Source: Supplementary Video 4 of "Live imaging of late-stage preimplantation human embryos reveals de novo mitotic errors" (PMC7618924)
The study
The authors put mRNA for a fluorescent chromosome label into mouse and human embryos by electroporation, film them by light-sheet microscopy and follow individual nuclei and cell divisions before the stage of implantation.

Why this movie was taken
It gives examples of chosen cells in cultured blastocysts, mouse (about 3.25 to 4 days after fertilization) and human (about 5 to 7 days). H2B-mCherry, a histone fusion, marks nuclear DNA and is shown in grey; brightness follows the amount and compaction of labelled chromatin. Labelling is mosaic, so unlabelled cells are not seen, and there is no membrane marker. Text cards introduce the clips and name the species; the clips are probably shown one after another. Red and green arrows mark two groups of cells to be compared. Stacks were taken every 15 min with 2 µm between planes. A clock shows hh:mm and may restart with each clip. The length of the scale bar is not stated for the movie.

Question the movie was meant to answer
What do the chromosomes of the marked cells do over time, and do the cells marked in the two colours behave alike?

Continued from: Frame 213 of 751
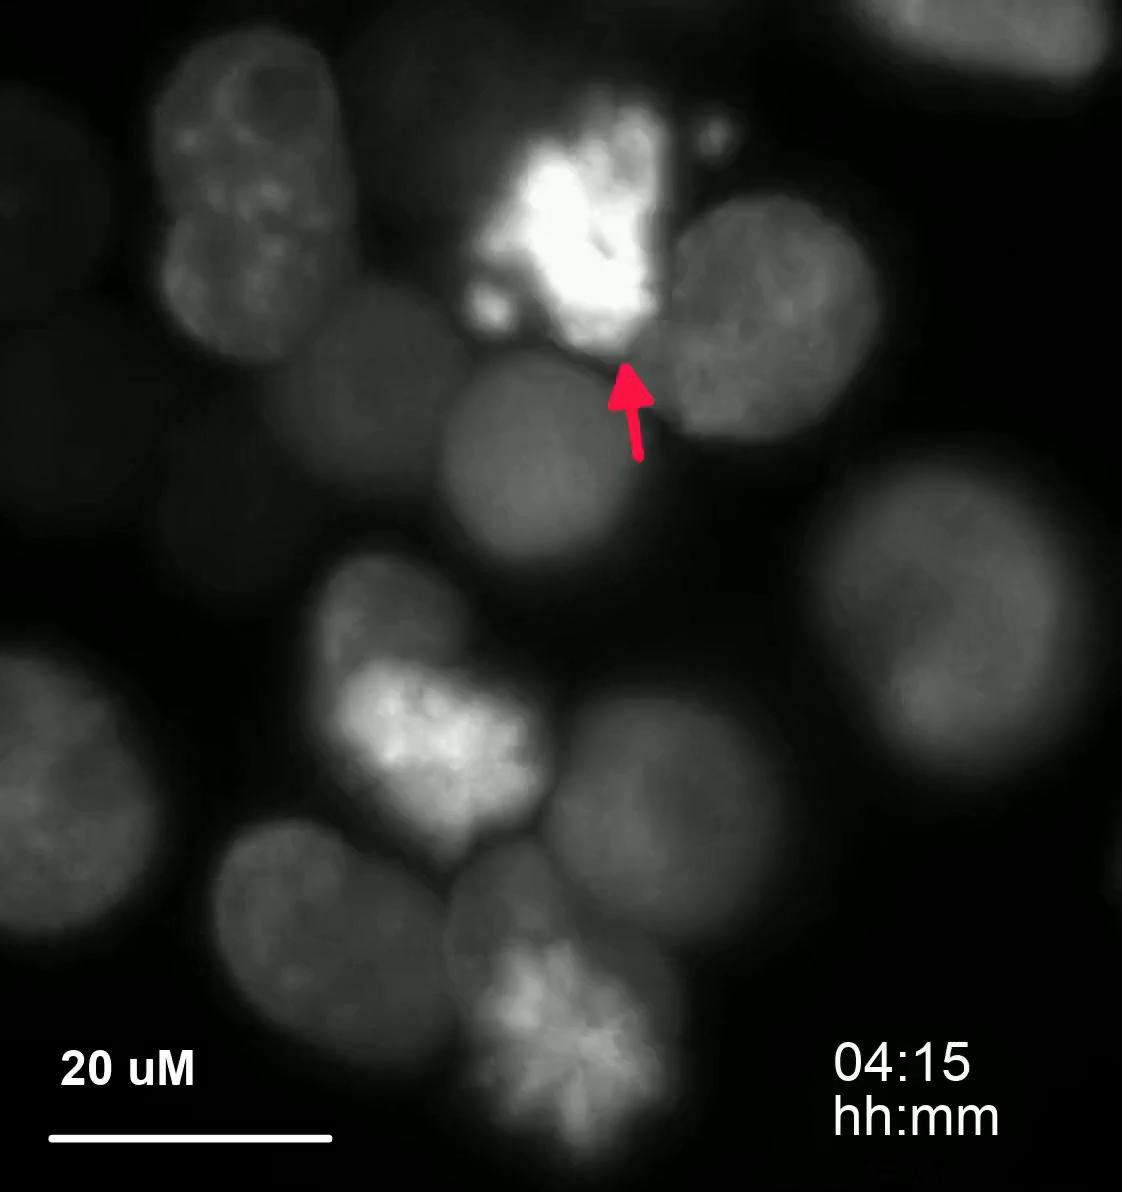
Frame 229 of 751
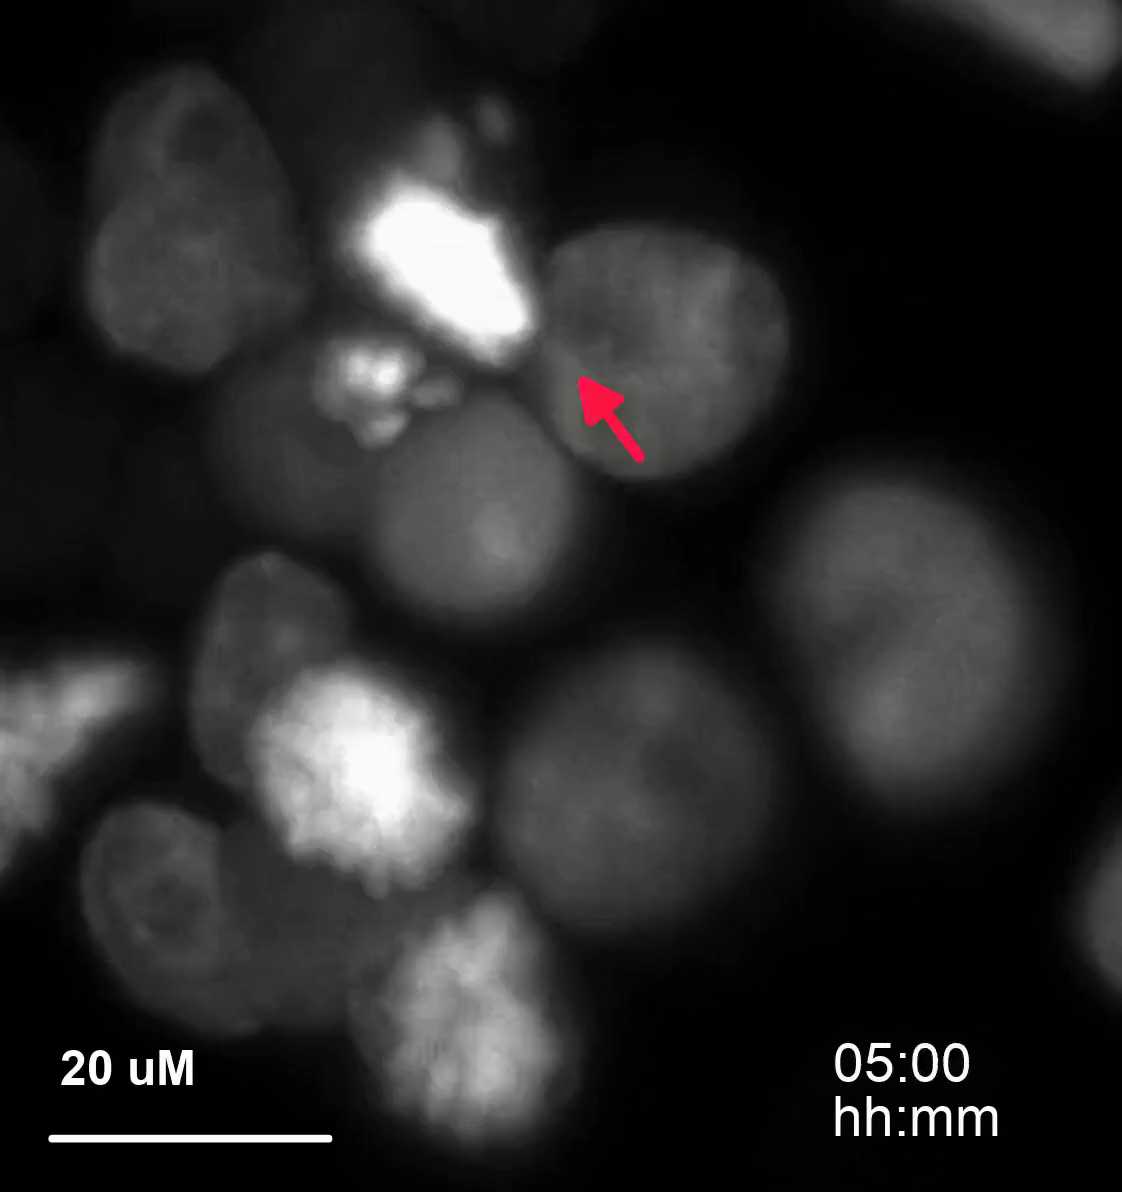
The red-marked cell is still in mitosis at 05:00, and its chromatin has sorted into a compact central mass and a growing outlying group. The loosened H2B-mCherry mass tightens by 04:45 into a short, smooth-edged plate, so the loss of alignment I described was partly reversible and its spindle probably still exerts force. Meanwhile the single body on one side becomes a pair, then by 05:00 a cluster of several lobes about 10 µm from the plate, with fainter chromatin on the opposite side. Progressive scattering toward both presumed poles supports cohesion fatigue, though chromosomes that fail to congress, or fragmentation, remain possible. Nothing has decondensed, so slippage has still not occurred.

The delayed unmarked cell is now a broad, rounded, fuzzy-edged mass, still undivided. The rosette neighbour also stays condensed, but about an hour is too short to call delay. Condensed chromatin appears at the field edge, probably the nucleus there entering mitosis, although another cell may have drifted in.

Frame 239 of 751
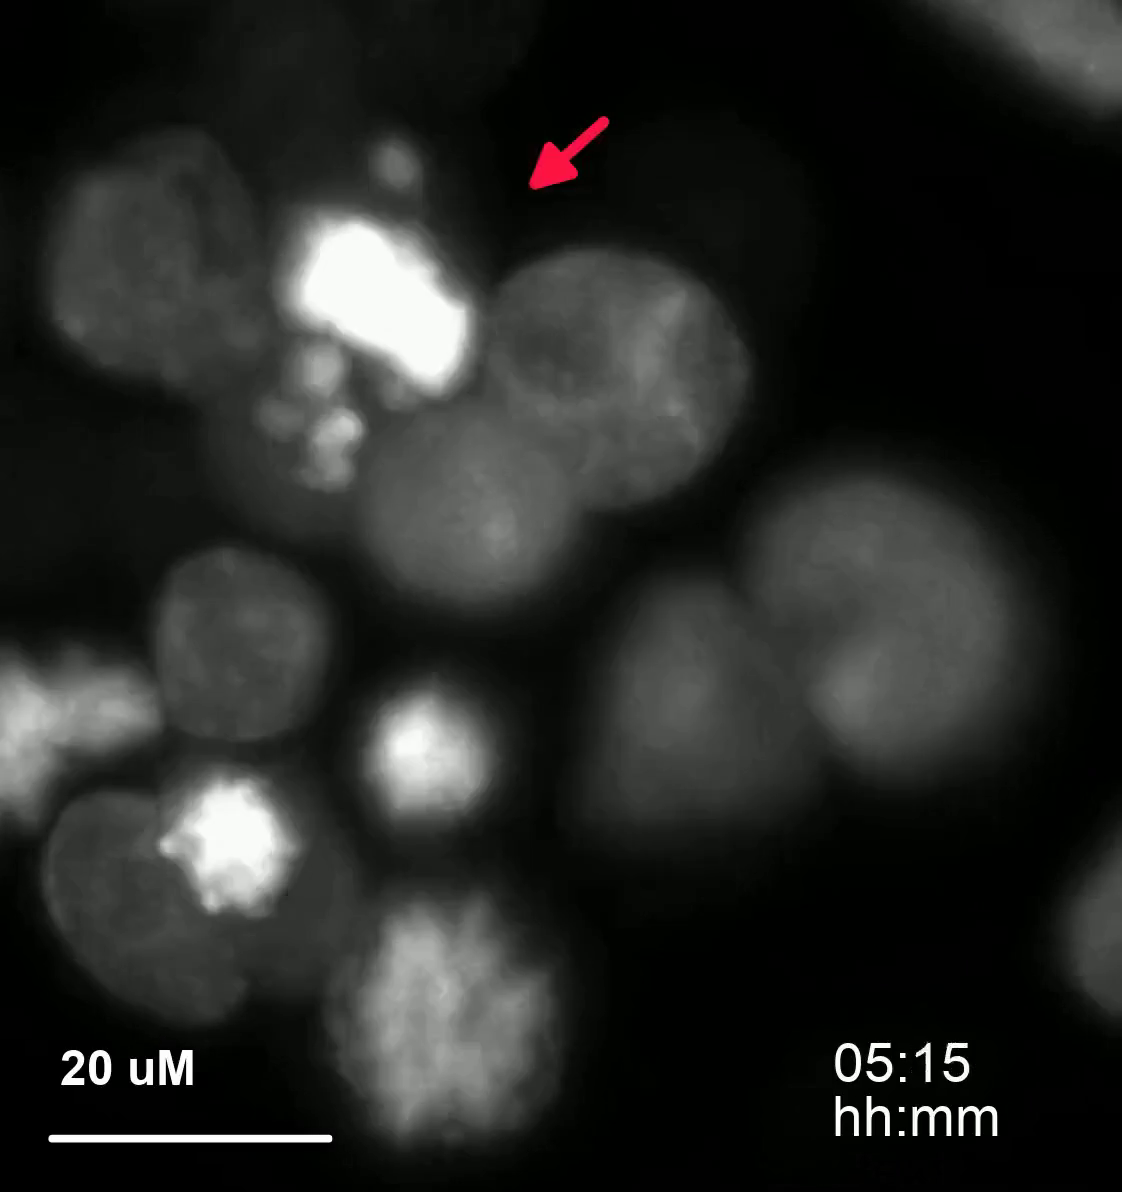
An unmarked neighbour has now probably completed anaphase while the red-marked cell remains blocked. The broad, fuzzy mitotic mass below becomes two compact, bright H2B-mCherry masses by 05:15, about 15 µm apart and centred close to where the single mass lay, as expected if separase cut cohesin and the spindle pulled the sisters apart within one 15-min gap. If this is the cell I had called delayed, its delay ended in division, so it weakens my case for a shared permanent arrest.

The red-marked cell keeps a saturated, compact plate after five hours, while its outlying cluster disperses into several separate bodies and one distinct body remains on the opposite side. Continued spindle pulling on stranded chromosomes or chromatids probably explains this, though fragmentation is still possible. No decondensation means slippage has not yet occurred.

The rosette neighbour also stays condensed and undivided, its chromatin spread with radiating arms.

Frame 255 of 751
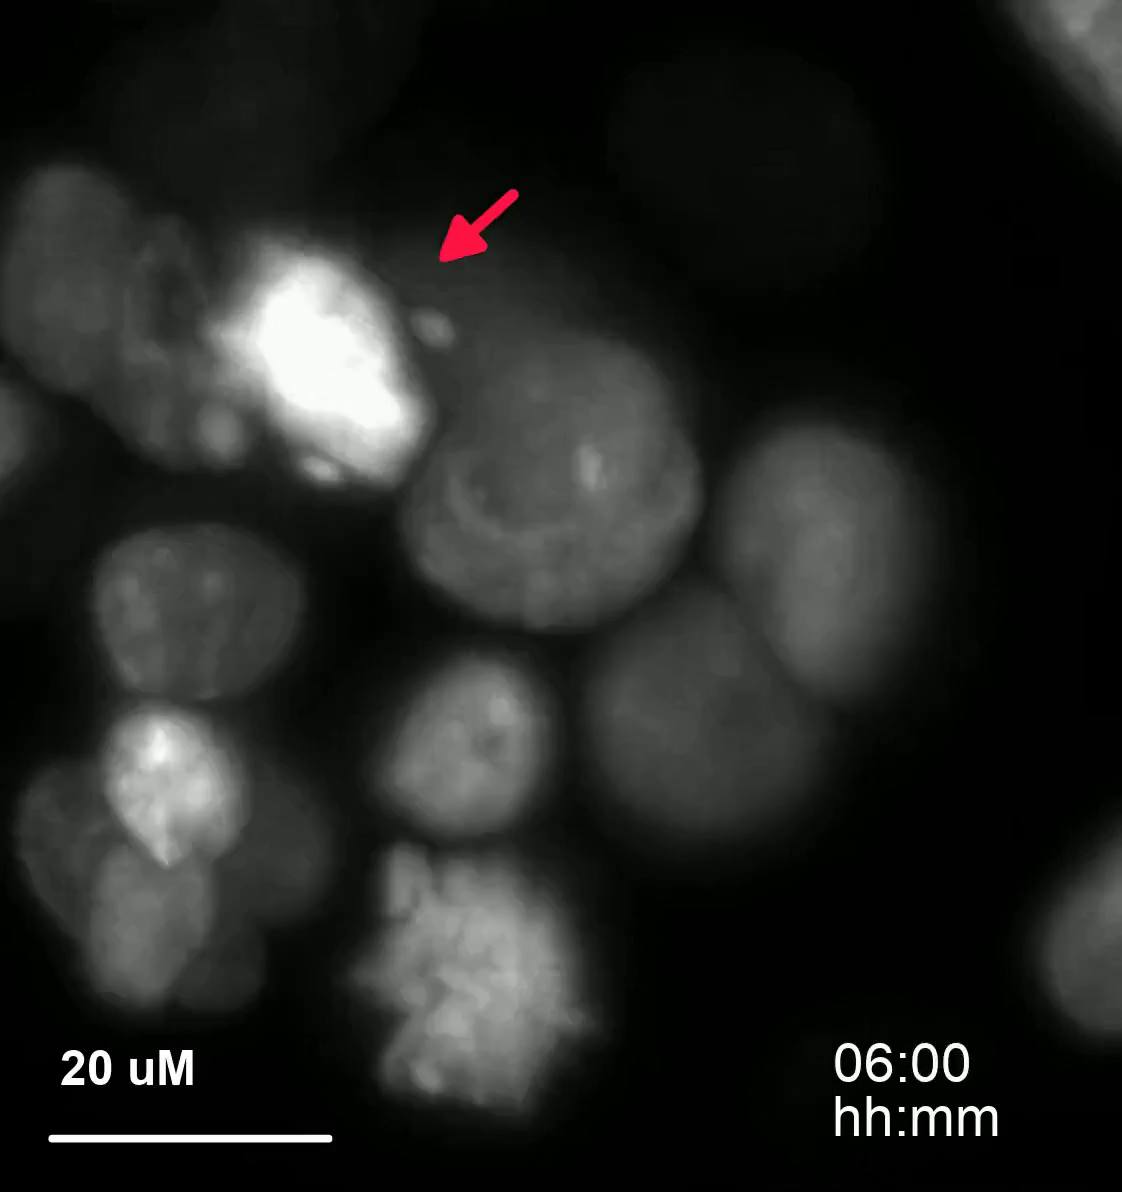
The embryo's other cells keep completing mitosis while the red-marked cell stays arrested at six hours. The two unmarked masses I read as anaphase sisters enlarge and dim by 06:00, supporting that division as their nuclei re-form. The edge cell has probably divided too: by 05:30 its band is replaced by two compact masses roughly 25 µm apart, on either side of its former position, and both are paler by 06:00. APC/C activation and nuclear re-formation therefore work in nearby cells.

The red-marked chromatin turns ragged by 05:30, then becomes a broader, smoother oval by 06:00, with fewer bodies outside it. Some bodies probably rejoined the mass or moved out of view. The swelling could be a loosening or rotating plate or the very start of decondensation; because H2B-mCherry remains saturated, slippage is not yet shown.

The rosette neighbour still has separate, thread-like chromosomes and no plate after about two hours. Its prometaphase now looks prolonged, so poor congression may not be unique to the red-marked cell.

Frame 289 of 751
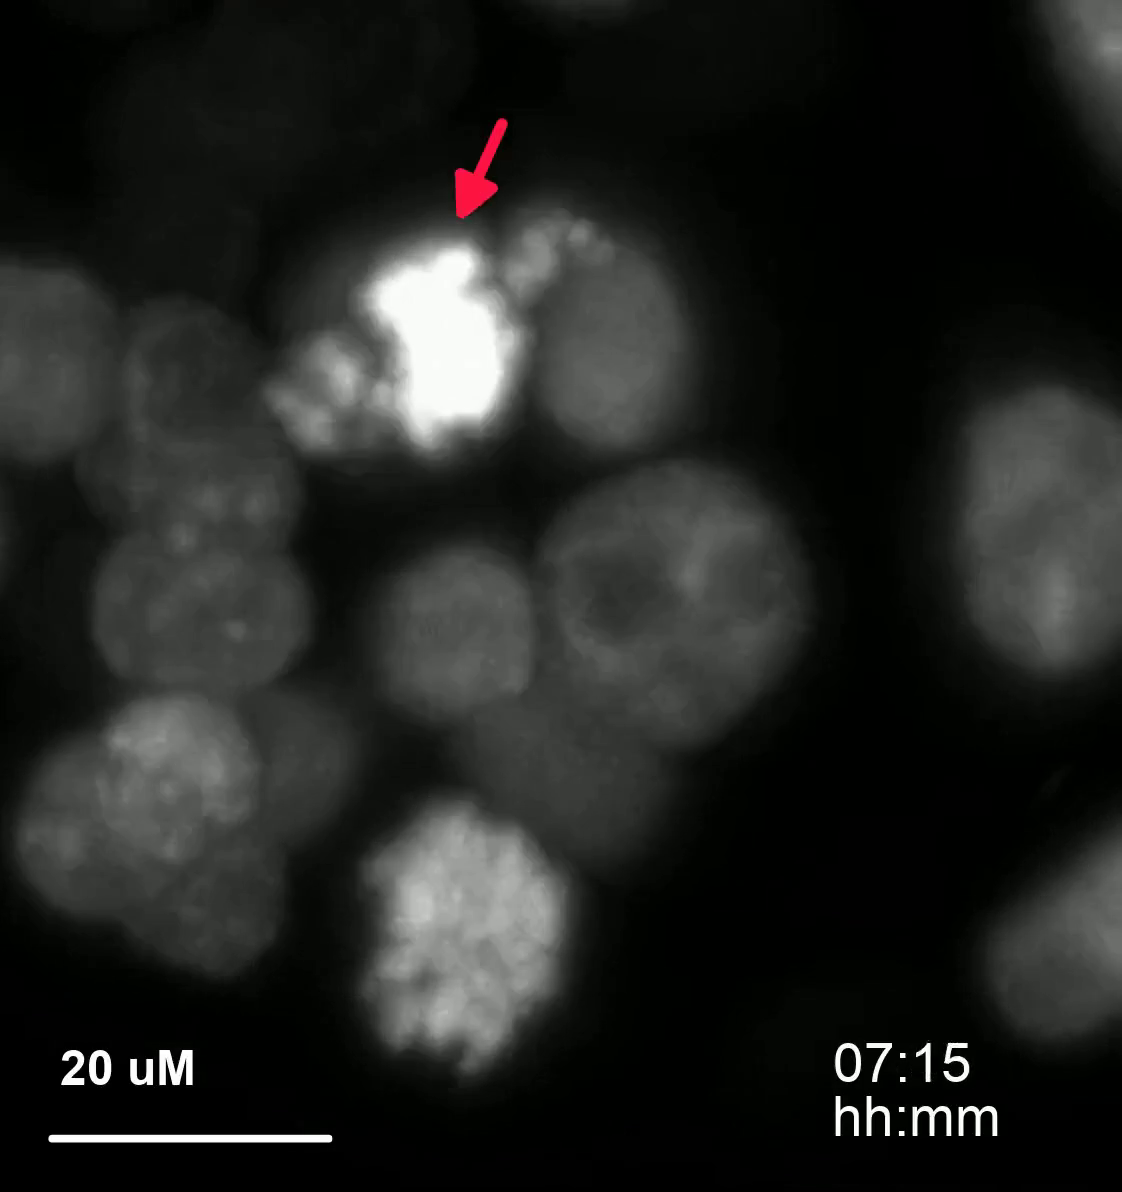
The red-marked cell remains in mitosis after more than seven hours, with its chromosomes now sorted more clearly into a central mass and two polar groups. Its broad oval turns ragged by 06:15, then tightens again by 06:30, so the swelling I noted was not lasting decondensation; a tilting or temporarily loosened plate fits better. Over the next 45 min, scattered H2B-mCherry bodies gather into lobed clusters on both faces, each about 10 µm from the plate's centre by 07:15. A spindle that is still bipolar is probably holding these chromosomes or separated chromatids near its poles. Growth on both sides favours cohesion fatigue, although failed congression remains possible. The central mass stays undivided and compact, so neither normal anaphase nor slippage has occurred.

The rosette neighbour is also still condensed after about three hours, its long threads now looking shorter and more granular. Chromosomes probably keep shortening during this delay, but an end-on plate could hide their alignment. Recently divided nuclei continue dimming, consistent with chromatin decondensing in interphase.

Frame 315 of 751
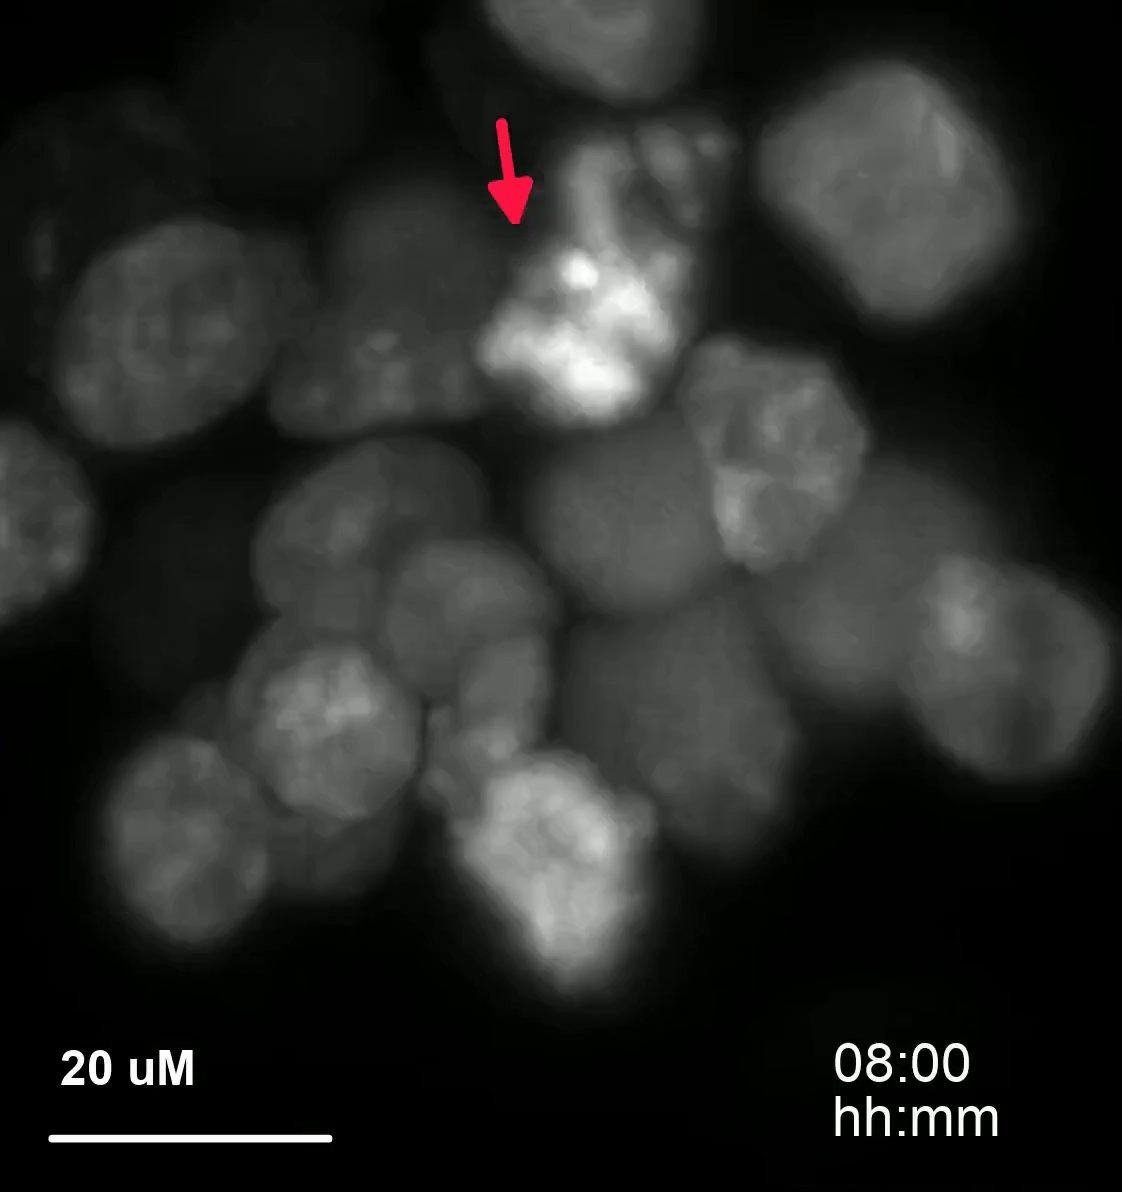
The red-marked cell is losing the ordered three-part arrangement of its chromosomes, and may be starting to leave mitosis. By about 07:30 its plate breaks into angular, branched lumps. Outlying H2B-mCherry bodies on one side then move to about 15 µm from the main mass, so the bipolar spindle I inferred is probably failing or elongating abnormally. At 08:00 the chromatin is no longer saturated, appearing as a lumpy mass with blurred extensions and small, partly hollow-looking bodies. Early decondensation as Cdk1 activity falls would fit, but so would a change in depth or viewing angle; slippage still needs a lasting interphase-like nucleus.

The whole embryo rearranges just before 08:00, with nuclei packed closer together. This could be blastocoel collapse, which cultured blastocysts often undergo, or rotation, and makes neighbours hard to track.

Just before this, two compact, bright masses about 22 µm apart appear on either side of the rosette neighbour, whose own chromatin becomes ring-like and loses roughly 40% of its signal. A second mitotic cell had probably been overlapping the rosette and has now gone through anaphase. Alternatively, the rosette cell has sent out part of its own chromosomes.

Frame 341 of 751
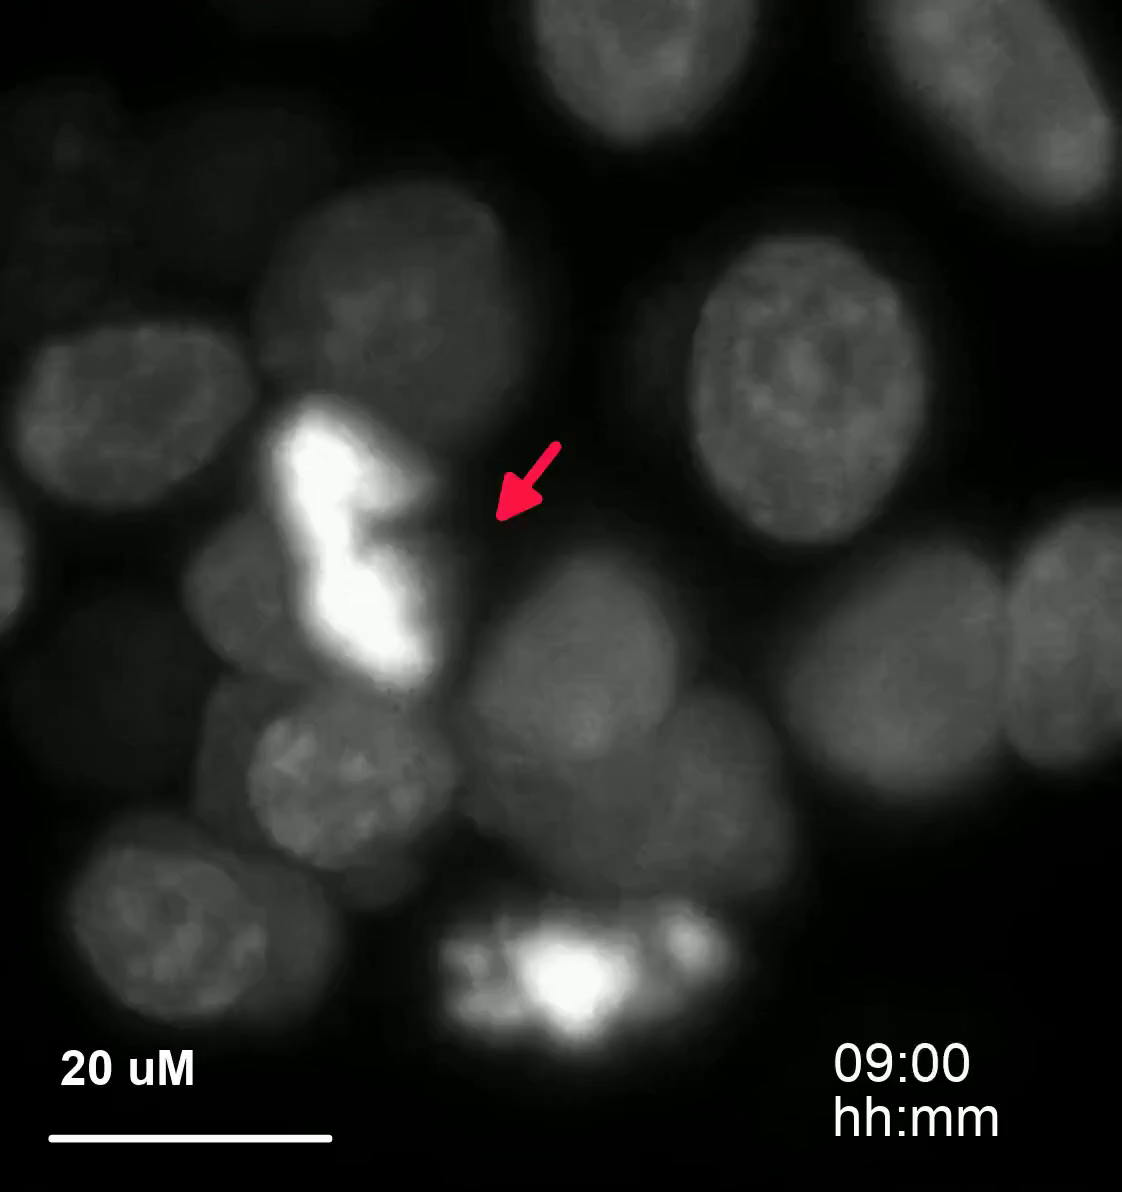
The red-marked cell is still in mitosis after about nine hours, so the dimming at 08:00, which I considered possible early decondensation, did not last. Its H2B-mCherry chromatin saturates again by 08:30, stretches into a lumpy chain about 25 µm long by 08:45, then gathers by 09:00 into a thick, notched band with few visible outliers. Spindle forces or rotation of the cell could explain this reshaping; one mass without two separated sets is neither anaphase nor slippage.

The embryo is probably re-expanding after blastocoel collapse: its nuclei move apart, and one neighbour's wrinkled nucleus becomes larger, smooth and oval. Refilling of the cavity probably stretches the epithelium again, and the movement carries the red-marked cell along.

An unmarked mitotic cell, possibly the former rosette neighbour, now has a compact central mass with chromatin groups roughly 8 µm to either side. This resembles the red-marked cell's earlier three-part arrangement, suggesting its segregation fault is shared.

